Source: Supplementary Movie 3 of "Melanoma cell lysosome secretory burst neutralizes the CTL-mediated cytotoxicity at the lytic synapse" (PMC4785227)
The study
The authors film human cytotoxic T lymphocytes meeting human target cells, and compare the late endosomes/lysosomes of melanoma cells with those of a conventional target, the EBV-transformed B-cell line JY.

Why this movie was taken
It is part of the baseline description of JY cells, with no T lymphocytes mentioned as added. Live JY cells sit in chambered wells with 8 µg/ml avidin-sulforhodamine (Av-SRho) in the medium. Av-SRho binds serglycin proteoglycans, which become exposed on the cell surface when vesicles fuse with it, and it can be taken up. Its signal is shown in pseudo-colour, over what looks like a grey transmitted-light image. Confocal spinning disk microscope, single panel. The printed clock (read as h:min:s) runs from 00:05:00 to 02:09:00, about 2 min per distinct frame; some frames are repeats. Scale bar 5 µm. The caption refers to one typical cell but does not mark which; several cells are in view.

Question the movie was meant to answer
How much Av-SRho signal, if any, appears on these cells over about two hours, where and when?

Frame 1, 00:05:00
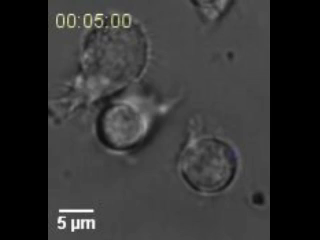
JY cells are B lymphoblasts kept proliferating by EBV, and like other haematopoietic cells they can store serglycin, a proteoglycan with highly negatively charged sugar chains, in secretory and late endosomal/lysosomal vesicles; other EBV-transformed B-cell lines up-regulate its expression (PMC4791248). When such a vesicle fuses with the plasma membrane, its membrane joins the surface and its serglycin meets the medium, where Av-SRho, probably drawn by avidin's positive charge, can bind it. Endocytosis can then carry the probe inward, so a spot on the rim may be fresh exposure and a spot inside may be uptake. With no T lymphocytes mentioned as added, the movie tests how much of this traffic JY cells perform spontaneously.

At 5 min the cells look alive and motile. Three are largely in view, rounded and roughly 7.5-10 µm across: the largest bears fine, microvillus-like projections and a ruffled, branching process at one end, its neighbour extends a tapering protrusion, and the third carries a small protrusion on one side. Lymphoblasts commonly polarise this way, using actin to probe and crawl. Av-SRho is almost absent; only one faint patch lies at the edge of the third cell. It could be an early exposure site, but one frame cannot separate that from nonspecific binding or just-internalised probe. A dark particle about 1.7 µm across lies free beside this cell and carries no probe, although it sits in the same medium.

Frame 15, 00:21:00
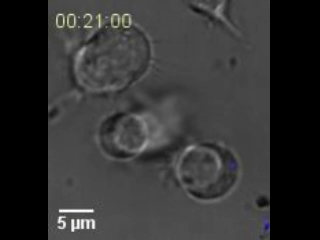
The JY cells bring only a little Av-SRho-binding material to their surface, in small, separate spots and with no T lymphocyte evident to trigger it. The third cell keeps its first patch at nearly the same edge throughout, so a stable site is now likelier than a chance flicker. By 21 min this spot lies about 1 µm inside the outline, in the cytoplasm beside what is probably the nucleus. Endocytosis of bound probe would explain that, but so would a surface spot above or below the focal plane.

Other spots are brief: one beside this cell's protrusion at 7-11 min, only a trace by 13, and a brighter one on the largest cell's flank at 13-15 min, gone by 17. Local exocytosis followed by shedding, uptake or drift out of focus could produce them; passing stained debris is also possible.

Meanwhile the cells keep remodelling, probably through actin: the largest withdraws its branching process, rounds up and separates from its neighbour, which spreads a broad veil.

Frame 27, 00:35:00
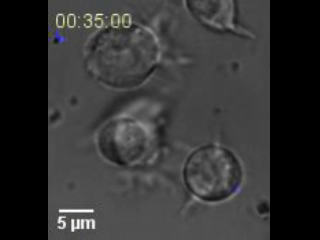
The third JY cell carries its Av-SRho spot through a full round of shape change without visibly adding to it, so net exposure of serglycin stays low here. The cell spreads toward its neighbour, the two overlap at 25-29 min, then it withdraws and is nearly round by 35 min. The spot stays on the side facing away from the contact, so touching another B cell does not draw signal to the interface. It slides about 3 µm around the periphery, which may reflect rotation of the cell or flow of surface material toward its rear. Because it is back on the rim at 35 min, the inward position at 21 min is weaker evidence for endocytosis, though a vesicle just under the membrane remains possible.

A faint patch over the neighbour at 25 min and a spot beside the largest cell at 27 min do not persist. At 35 min probe also marks a particle detached from any cell, making stained debris a more likely source of such brief signals. The largest cell, meanwhile, repolarises, extending processes from its opposite side.

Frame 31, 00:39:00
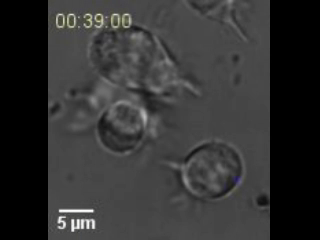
Shape change and serglycin exposure remain uncoupled in these JY cells: their surfaces remodel within minutes, yet Av-SRho still marks essentially one small site. The largest cell turns its slender processes into a broad protrusion by 37 min, and by 39 min its body has elongated into it, ending in a thin tip. Actin-driven protrusion followed by movement of cytoplasm probably explains this. Its neighbour does the reverse, losing its veil on one side and rounding up, while an out-of-focus sheet appears toward its other side. Neither cell gains probe, so this membrane turnover does not require visible release of serglycin.

On the third cell the spot dims at 37 min, recovers at 39 min and shifts about 1 µm along the rim. Small focus changes could cause the dimming. A trace just inside the edge at 39 min is too faint to call uptake. The probe-marked particle has gone by 37 min, consistent with drifting debris.

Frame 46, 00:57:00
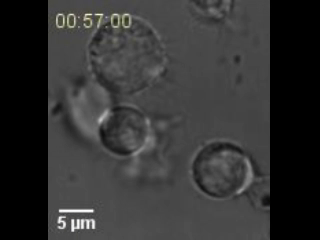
The third JY cell loses its one durable Av-SRho spot, so after almost an hour no cell in view has accumulated detectable serglycin at its surface. The spot holds its place on the rim through 47 min, then is missing from 49 to 57 min, longer than the dip at 37 min. Shedding, bleaching, dispersal or rotation out of the focal plane could each explain this. No internal spot replaces it, so uptake gains no support. Faint probe over the neighbour at 41, 49 and 55 min does not last in consecutive frames. Traces appear near the dark particle between 41 and 51 min, but the particle itself stays essentially unmarked.

The third cell reverses polarity: it retracts its old protrusion, rounds up, and by 53-57 min extends a lamella from the side that had carried the spot, reaching the particle with a slender process. This weakens the idea that the spot marked a stable rear. The largest cell keeps a tuft of fine processes until 53 min, then rounds up. The out-of-focus sheet beside the neighbour compacts into a rounded body by 51 min and spreads again, so it may be another cell at a different height.

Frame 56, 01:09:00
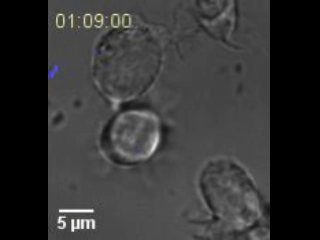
The JY cells now engage one another mechanically, still without building up Av-SRho where they touch. By 61-63 min the largest cell is drawn into a point against its neighbour, and the tether persists to 69 min, suggesting adhesion under tension. At its opposite end it puts out fine processes, which reach the tapering cell at the field edge by 65 min. Actin probably drives these processes.

The sheet beside the neighbour disappears between 59 and 63 min as the neighbour becomes larger and elongated, so it may have been that cell's own lamella rather than the separate cell I suggested. The nested outlines at 69 min leave stacked cells possible, as does a change in height. The third cell is still round at 67 min, when an arriving cell's ruffled edge touches it. By 69 min it has elongated and moved about 2 µm, allowing for the field's drift, so that its body lies against the dark particle its processes had probed. The particle keeps its place and has carried little or no probe so far.

At 69 min, faint probe appears over the largest cell and its neighbour, too briefly to call exocytosis or uptake. The strongest patch lies off any visible cell, so stained debris or an unseen cell could explain it.

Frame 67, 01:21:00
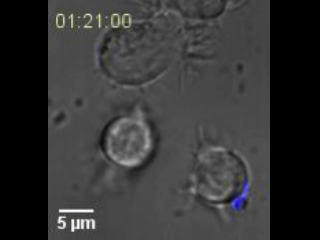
What is probably the third JY cell picks up the dark particle it had been probing, and the particle, essentially unmarked for over an hour, now carries the strongest Av-SRho signal so far. The cell covers the particle's side at 71 min. By 73 min it has rounded up and pulled back with the particle stuck to its rim, about 2 µm from where it had rested, leaving the old spot empty. Probe marks the particle and a separate patch just outside the rim, and by 79-81 min forms a streak about 3 µm along the adjoining rim. Long exposure to the same medium had not stained the particle strongly, so it probably gained serglycin or stained material around the time of contact: from this cell, from the arriving cell that touched it, or from other debris. Local vesicle fusion and transfer of debris both fit, and no clear internal signal shows uptake. The cell meanwhile sprouts fine processes from its other sides.

The largest cell drops its tether by 71 min, and its neighbour rounds up. It then elongates onto the upper cell, fanning out filopodium-like processes by 81 min, without probe at the contact. I called its faint flank signal at 69 min too brief, but a weak trace recurs there, away from the contact, so a small persistent site is possible.

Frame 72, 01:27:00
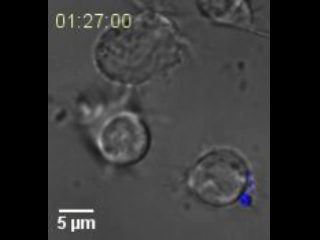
The third JY cell keeps the captured-looking Av-SRho body but gains no more signal around it. The body stays on the rim, while the adjoining streak thins by 83 min and breaks into weak puncta by 85-87 min. Stained material clumping, dispersing or shedding would fit, and slight focus changes could contribute. Continued vesicle fusion should instead add signal, and no clear internal probe shows uptake. The cell meanwhile pulls in most of its fine processes.

The neighbour switches from round to polarised in about 2 min: by 85 min it throws out a broad veil above or below focus, which ruffles at its tip by 87 min, while a thin process reaches the largest cell. This burst, probably actin-driven, strengthens the reading of the earlier sheet as its own lamella. The veil also covers a small dark particle; capture is possible, but no probe appears there.

The largest cell draws in its filopodium-like fan and rounds up as the upper cell moves away, so that contact was transient and left no visible probe.

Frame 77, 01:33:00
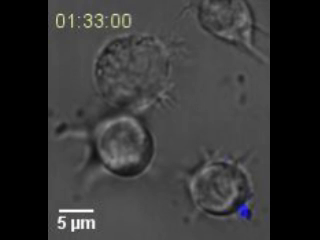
The third JY cell still gains no lasting Av-SRho signal. The probe-marked body stays fixed to the same part of the rim, but the adjoining streak is essentially gone by 29 min past the hour. Shedding, dispersal or movement out of focus would fit this better than continuing serglycin release. By 93 min only a few faint puncta appear at or just inside the rim, too weak and brief to call exposure or uptake. The cell meanwhile grows fine, radiating processes from its upper side, without matching gain of probe.

The neighbour redirects its protrusion. Its veil folds toward the largest cell at 89 min, is mostly drawn in by 93 min, and an out-of-focus lamella then spreads on the opposite flank, with a thin process reaching the dark particle there. Actin is probably being disassembled at one site and rebuilt at another. The small particle the veil covered reappears in place, so my suggested capture did not happen.

The largest cell and its neighbour close their gap, again without probe at the contact, while the largest forms two tufts of filopodium-like processes.

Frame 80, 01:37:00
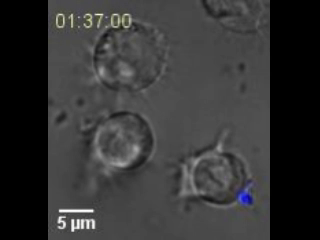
The third JY cell repolarises while its Av-SRho signal stays almost unchanged. It draws in most of its radiating processes by 95 min. By 97 min it has spread a two-cornered lamella toward its neighbour and one slender process from its upper side, probably by rebuilding actin. The probe-marked body now lies opposite the lamella, but it has kept its place on the rim throughout, so this does not show transport to a rear. Faint probe on a short process beside it could be smeared stained material or a little new exposure. No clear signal appears inside.

The largest cell and its neighbour separate again, opening a gap of about 3 µm bridged at most by a blurred strand. No probe remains where they touched. The largest cell loses its two tufts, and its bright cytoplasmic bodies carry no clear probe. The neighbour retracts its process from the dark particle, leaving it behind: probing without capture. A free spot at 95 min is gone by 97, as with earlier debris.

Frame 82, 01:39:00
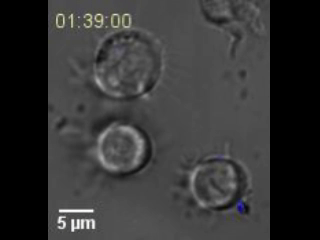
The third JY cell dismantles the lamella it built only minutes ago, again without a matching gain of Av-SRho. The two-cornered sheet is replaced by short, blurred projections and the upper process thins, probably as actin disassembles, though a focus change could hide part of the sheet. The probe-marked patch on the rim shrinks and now sits beside a dark body instead of covering it, and the signal on the adjacent short process is lost. This favours stained material loosely attached to debris over continuing serglycin release.

A faint new trace lies on this cell's upper rim, near the base of the slender process, and another over the largest cell's cytoplasm. Either could be slight exposure or, in the largest cell, uptake, but one frame cannot establish this.

The upper cell exchanges its smooth lamella for a ruffled edge and a bent process about 4 µm long. The neighbour sends a thin process back toward the dark particle. The cells' common shift is drift, since the debris moves equally.

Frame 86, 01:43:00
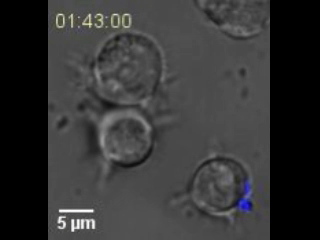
The third JY cell regains Av-SRho at its old site, so the signal here fluctuates rather than steadily disappearing. Probe again covers the dark body on the rim by 103 min, and a second patch about 2 µm long, faint at 101 min, brightens along the adjoining rim where the earlier streak lay. Together they return to nearly the level of the earlier peak at 81-83 min. This weakens my reading of the loss at 99 min as shedding of loosely attached material. Rotation of the rim through focus, renewed spreading from the body, or fresh serglycin exposure could each explain the return. No clear probe appears inside, and the traces seen at 99 min on this cell's upper rim and over the largest cell are gone.

The neighbour sends a ruffled protrusion to the free dark particle beside it at 101 min, withdraws it by 103 without taking the particle, and shifts toward the largest cell. Together they close a gap of about 3 µm, probably by actin-driven movement and adhesion, again without probe at the contact. The upper cell loses its bent process and rounds up.

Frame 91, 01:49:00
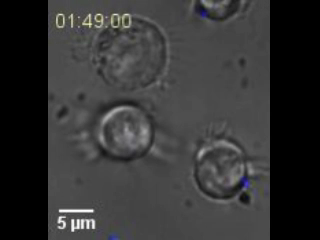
The third JY cell keeps its Av-SRho patch on the rim while the attached dark body loses its signal, so the two are separable. The body is covered at 103 min, marked only on its cell-facing side by 105-107, and bare by 109, though still attached, looking as it did before the cell took it. Probe passing from the body to the membrane would fit, as would bleaching, shedding or rotation. With a patch on the membrane beside a bare particle, local serglycin exposure by the cell is harder to dismiss, but the rim patch does not grow. No clear internal signal shows uptake.

The upper cell gains a small rim spot by 107 min that persists at 109: possibly fresh serglycin exposure or captured material, since probe also appears away from any visible cell.

The largest cell and its neighbour separate to about 1.5-2 µm, again leaving no probe. The third cell replaces its lower-side processes with a filopodium-like fan above and longer processes beside the rim patch, probably through actin turnover.

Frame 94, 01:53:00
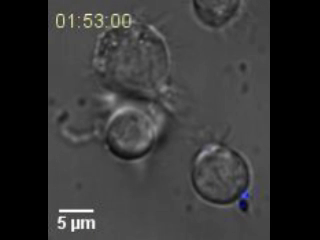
The third JY cell's Av-SRho stays at one rim site, and the attached dark body, bare at 109 and 111 min, carries probe again at 113. I suggested that probe might pass from the body to the membrane, but the body's recovery while the rim patch persists argues against simple one-way transfer or bleaching. Rotation through focus or repeated exchange fits better; local serglycin exposure remains possible. A very faint trace on the upper rim is too weak to call exposure. The cell meanwhile withdraws the long processes beside the patch and reduces its upper fan.

The upper cell's spot is missing from 111 min, so it was lost or left focus without any visible internal counterpart.

The neighbour gathers a ruffled tuft by 111 min, then by 113 has a bent process, about 6 µm long, ending near the dark particle, with a ruffled sheet on its opposite flank. It and the largest cell almost close their gap, probably through actin-driven spreading, again without probe at the interface.

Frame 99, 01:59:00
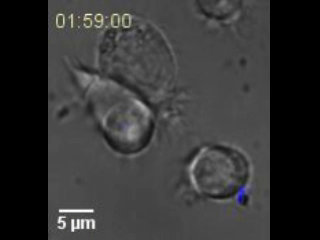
The neighbour repolarises strongly and, for the first time, shows faint Av-SRho within its outline in two successive frames. It draws back the bent process by 115 min, spreads a blurred veil toward the dark particle at 117, then by 119 forms a broad protrusion along the largest cell, about 10 µm from the round part of its body to the tip. Actin-driven protrusion followed by cytoplasmic flow probably explains this. The particle is again left behind, and no probe marks the interface. The faint signal shifts from near one side to the middle of the cell: early uptake is possible, but so is a spot on the surface above or below focus.

The third cell keeps its rim patch. The attached body is bare at 115-117 min and marked on its cell-facing side at 119, again favouring rotation or exchange over steady release. A trace just inside the rim is too weak to call uptake. Meanwhile this cell's fine processes switch from its upper side to the side opposite the patch, while the largest cell's filopodium-like tuft reaches toward it at 117 and then shortens.

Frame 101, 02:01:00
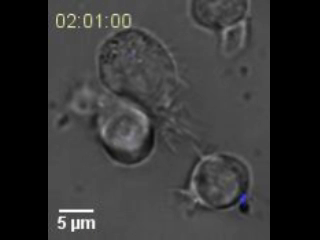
The neighbour abandons the protrusion it had just built along the largest cell: within 2 min the long tip is gone, leaving a shorter extension and a blurred, ring-like lobe near the dark particle. Actin disassembly and contraction probably pull the cytoplasm back, although part of the protrusion may have left focus. Its faint Av-SRho stays near mid-cell for a third successive frame, making a real site more likely than a chance flicker. But it has faded to less than half its strength at 119 min, so nothing is accumulating, and uptake remains indistinguishable from a surface spot above or below focus. A new trace over the largest cell's cytoplasm is equally ambiguous.

The largest cell's filopodium-like tuft lengthens again, almost meeting a fine process on the third cell, with no probe between them. The third cell replaces its cluster of fine processes with a slender one opposite the rim patch. That patch shrinks and the attached body is nearly bare, again arguing against steady serglycin release. The upper cell extends a lobe about 4 µm long, without probe.

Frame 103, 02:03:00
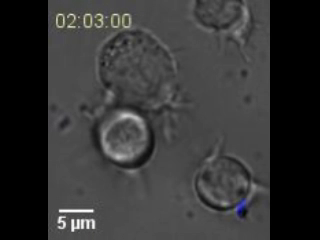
The neighbour completes its retreat and rounds up, losing the faint mid-cell Av-SRho that had lasted three frames. Cortical contraction and actin disassembly probably drew in its extension and ring-like lobe, leaving only short processes toward the largest cell and a small dark particle, which stays behind. Because rounding changes the cell's height, the probe may simply have left focus; its loss means the signal cannot be called accumulating uptake. The trace over the largest cell also disappears, so it was probably no more than a flicker.

The third cell's rim patch brightens and lengthens to about 2.5 µm, again covering much of the attached body. This repeats the earlier rise and fall, fitting rotation or exchange better than steady serglycin release, though a local burst of exposure is possible. Its processes switch sites, one beside the patch and one on the upper side, while the largest cell's tuft draws back and their near-contact ends. The upper cell swaps its lobe for a thin, probe-free process.

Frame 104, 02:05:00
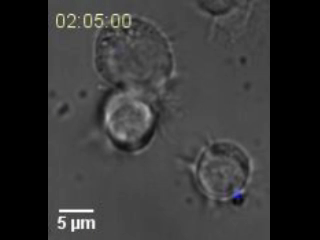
The neighbour ends its rounded pause and re-engages the largest JY cell, still with no Av-SRho at the interface. Allowing for the field's drift, its body moves about 1 µm, and its contour, nearly circular at 123 min, opens into a blurred bridge of cytoplasm or overlapping membrane at the contact. Adhesion plus actin-driven spreading would explain this. The coarse processes beside the junction give way to a fan of very fine ones, probably filopodia, and the process toward the small dark particle is drawn in.

The third cell's Av-SRho shrinks again to a compact spot about 1.5 µm across where the attached body meets the rim, leaving most of the body bare. This further swing fits rotation or exchange better than steady serglycin release. A trace just inside the rim is too weak to call uptake. The cell swaps its earlier processes for one facing the neighbour. The trace that returns over the largest cell's cytoplasm remains flicker-level.

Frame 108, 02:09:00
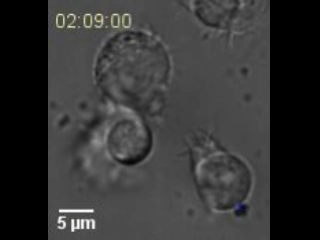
The JY cells end the two hours still remodelling vigorously, yet with almost no serglycin exposed. The neighbour repolarises once more: blurred processes appear on its flank facing the dark particles at 127 min and widen by 129 into an out-of-focus veil reaching about 5 µm from its round body. Actin assembly probably drives this, while the fine fan beside the junction disappears. Contact with the largest cell persists without probe, and the trace over that cell's cytoplasm is lost, so it never became a stable site.

The third cell gathers a few slender processes into a tuft about 4 µm long opposite its Av-SRho patch and becomes pear-shaped. The patch dims to roughly a tenth of its earlier peak and now lies mostly over the attached body. That body was essentially unmarked before the cell picked it up, so the probe may report a little serglycin exposed by the cell and spread onto the particle, or stained material trapped between them; the frames do not decide. Without T lymphocytes evident, these cells show sparse, fluctuating surface signal, no progressive accumulation and no convincing uptake.

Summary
JY cells are EBV-transformed B lymphoblasts. If a serglycin-containing vesicle fuses with their plasma membrane, Av-SRho in the medium can bind the exposed proteoglycan, and endocytosis may then carry it inward. Over two hours, with no T lymphocyte evident, little of this traffic was visible. The third cell carried one faint rim site from 5 to 47 min, missing by 49-57 min. It then crawled against a free, essentially unmarked dark particle at 69-71 min, and at 73 min what is probably the same cell had pulled back with that particle on its rim, now strongly probe-marked. Signal spread along the rim by 79-81 min, rose and fell, peaked at 81-83 and 103 min, and had dropped to about a tenth of that by 129 min. Faint signal within the neighbour lasted only from 117 to 121 min, fading throughout.

The cells meanwhile rounded, spread and repolarised, probably through actin turnover and cortical contraction. The largest cell and its neighbour shared a tether at about 61-69 min, then repeatedly separated and rejoined, remaining in contact at 129 min. Neither reshaping nor contact between cells built up probe.

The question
The movie answers partly. Signal is low: nearly absent at 5 min, scattered and faint on the cells at 69 min, and strongest on one cell's rim and its attached particle between about 73 and 103 min (83 and 103 min are clear examples). At 119 min it is on the cell-facing side of the particle, and by 129 min it is dim and mostly over it. No cell shows progressive accumulation or convincing uptake. The strongest signal may come partly from captured material, so cell-derived exposure could be lower still. Focus changes and few cells prevent a firm rate or proof of absence, and this movie has no positive control of its own. The paper's companion movie of D10 melanoma cells in the same probe is a useful one: rim spots are detectable throughout, usually on more than one of three cells, though the display scales differ. This movie cannot tell whether T lymphocytes would change the JY signal; in two companion movies of peptide-pulsed JY cells with T lymphocytes, I saw no lasting probe on the attacked JY cell over about half an hour.

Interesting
First, the neighbour built a protrusion reaching about 10 µm from its round body by 119 min, lost most of it by 121 and was round by 123. Repeated repolarisation is well supported; its role, perhaps environmental probing, is a guess. Actin imaging with Arp2/3 or myosin II inhibition, in 3D, would test the mechanism.

Second, the largest cell and its neighbour repeatedly parted and re-engaged. In other EBV-transformed B cells, LFA-1 and ICAM-1 maintain clumping (PMC5705804), so reversible integrin adhesion is plausible. I am confident of the contacts, not the molecules; blocking antibodies would test them.

Third, the particle lay in probe-containing medium for over an hour essentially unmarked, then carried strong signal within 2 min of being picked up by the third cell. The cell may have transferred exposed serglycin to it, or stained debris may have stuck at the same time; the arriving cell was close too. Related B-cell lines do up-regulate serglycin (PMC4791248), so a lack of cargo is not the obvious reason for the low signal. Rotation could create the later fluctuations. Z-stacks with a membrane dye, inert beads offered to wild-type and serglycin-deficient cells, and quenching of extracellular fluorescence would separate transfer, capture and uptake.

